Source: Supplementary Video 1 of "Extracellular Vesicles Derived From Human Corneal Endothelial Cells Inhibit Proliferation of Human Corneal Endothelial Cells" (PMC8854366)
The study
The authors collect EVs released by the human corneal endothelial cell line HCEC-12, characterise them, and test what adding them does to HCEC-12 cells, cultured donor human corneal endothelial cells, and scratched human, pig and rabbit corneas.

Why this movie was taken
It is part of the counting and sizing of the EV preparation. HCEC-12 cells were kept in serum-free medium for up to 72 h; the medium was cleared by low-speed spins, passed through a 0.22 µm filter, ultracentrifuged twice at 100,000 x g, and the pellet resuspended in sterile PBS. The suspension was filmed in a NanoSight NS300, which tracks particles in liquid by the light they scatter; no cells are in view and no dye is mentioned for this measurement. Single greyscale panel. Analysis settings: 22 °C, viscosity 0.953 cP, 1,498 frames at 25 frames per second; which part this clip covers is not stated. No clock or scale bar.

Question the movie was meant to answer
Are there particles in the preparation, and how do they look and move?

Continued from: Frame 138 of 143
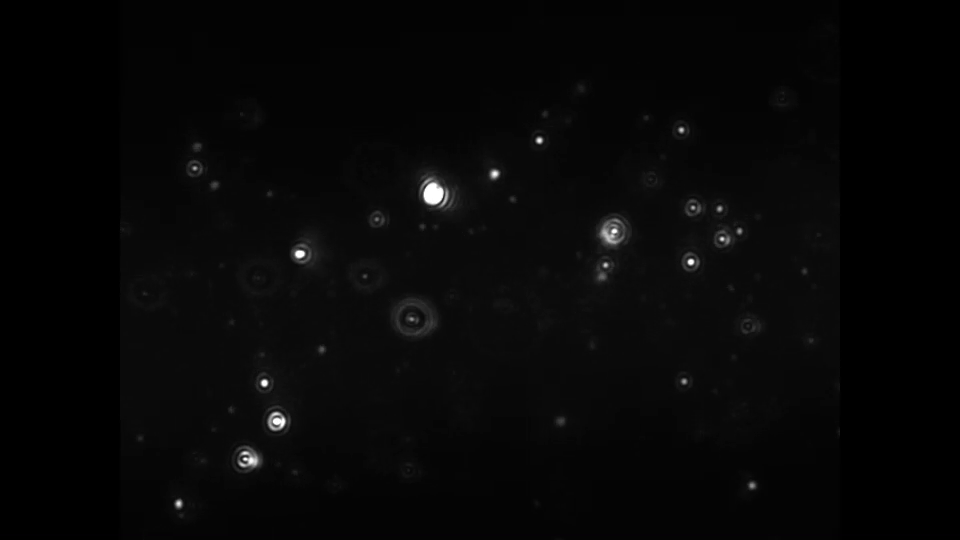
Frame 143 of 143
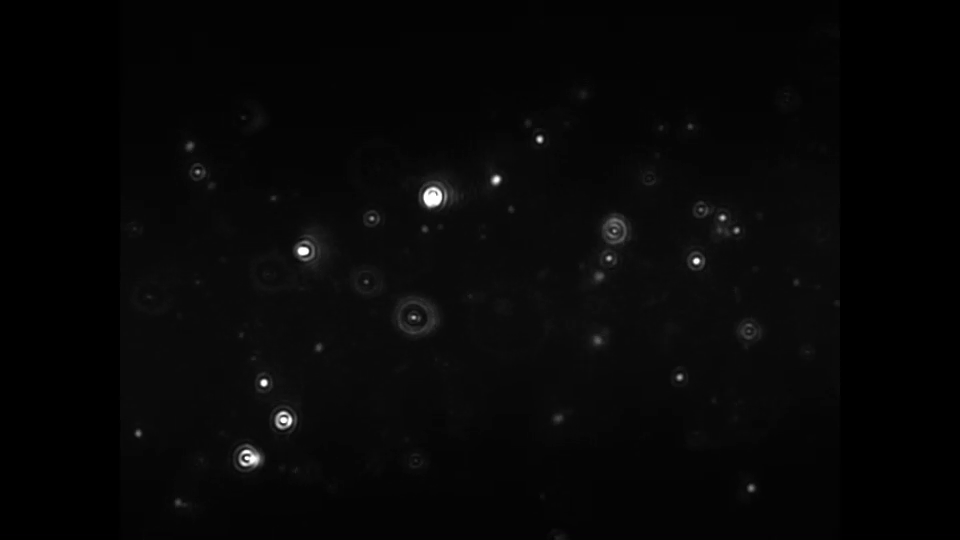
The vesicle preparation ends as it began, diffusing freely; over these five frames (about 0.16 s at capture rate) neighbours step in different directions with no clear shared drift. The clearer particles move about 0.7 µm on average, against roughly 1.5 µm expected for a 100 nm vesicle. That again points to several hundred nanometres, probably clumps, although the scale and frame rate are assumed and bright scatterers overrepresent large ones. The fainter, probably smaller vesicles are harder to follow.

The lower-left pair widens slightly, and two close particles below the bright right-of-centre one part from about 1.7 to 2.9 µm, so neither pair looks bound.

The brightest particle shrinks, becomes two-lobed and is round again within three images, while a faint ringed particle at lower right appears and fades in about 0.1 s. Such speed favours turning or interference over diffusion through depth.

So the preparation contains many independently moving particles of uneven brightness; identifying them as vesicles needs membrane markers or electron microscopy.

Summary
HCEC-12 cells released vesicles into serum-free medium. Isolated in PBS, the particles no longer interact with cells, and collisions with water molecules move them, smaller ones diffusing faster. Every fifth frame repeats the one before, so the clip holds 114 distinct images, about 4.5 s at the 25 per second capture rate. Over that time the particles wander independently: neighbours part, and pairs approach and separate. The lower-left pair starts nearly 10 µm apart, closes to about 3.5 µm by 2.0 s (frame 65) and is about 7 µm apart at the end, assuming the usual 100 µm field.

A slow current runs beneath the diffusion. Nearly all particles followed from first frame to last end displaced to the same side, by 4–5 µm on average, close to 1 µm per second, although some intervals hide it. Vertical shifts remain mixed. Several bright particles flicker at separate times throughout, often from one image to the next, while others hold steady. They are probably irregular clumps turning, though interference or locally uneven light could contribute. No lasting joining or splitting is visible.

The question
Yes: the preparation contains particles, clearly present from frame 1 to frame 143. They appear as a few dozen distinct points or ringed spots plus many fainter ones, differing greatly in brightness; rings mainly reflect focus, not vesicle size. Their motion is also clear: frames 1, 33, 65, 114 and 143 show changing neighbour positions, consistent with Brownian motion plus weak drift. Size is answered only partly. With drift removed, most particles that can be followed for over 2 s diffuse as if about 200–700 nm across, typically near 300 nm. The scale and capture rate are assumed, however, and particles near 100 nm move too fast to be followed this long, so this is a biased sample. Identity is not answered, because scatter cannot separate vesicles from protein aggregates or lipoproteins.

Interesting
1. The followed particles move slowly for material passed through a 0.22 µm filter. Vesicles may have clumped during pelleting, which could alter the dose cells receive. Moderately likely; tracking with a known scale, electron microscopy, and comparison before and after ultracentrifugation would test it.

2. The brightest particle alternates between two lobes (frame 33) and a rounder form (frames 114 and 143), and others flicker independently while equally clear neighbours stay steady. It and the flickering central one are also among the slowest. They may be non-spherical aggregates. Moderate confidence, since interference could mimic this and changing shape makes their centres hard to place; polarised scattering or electron microscopy, with spherical beads as a control, would help. The lower-left particle's lobe keeps its side throughout, so that one is probably optical.

3. The lower-left pair approaches (frame 65), then separates (frame 143). This shows only that they did not stick; they may never have touched. Surface charge might limit clumping in PBS, but that is a guess. Zeta potential, and sizing over hours at several salt concentrations, would test it.

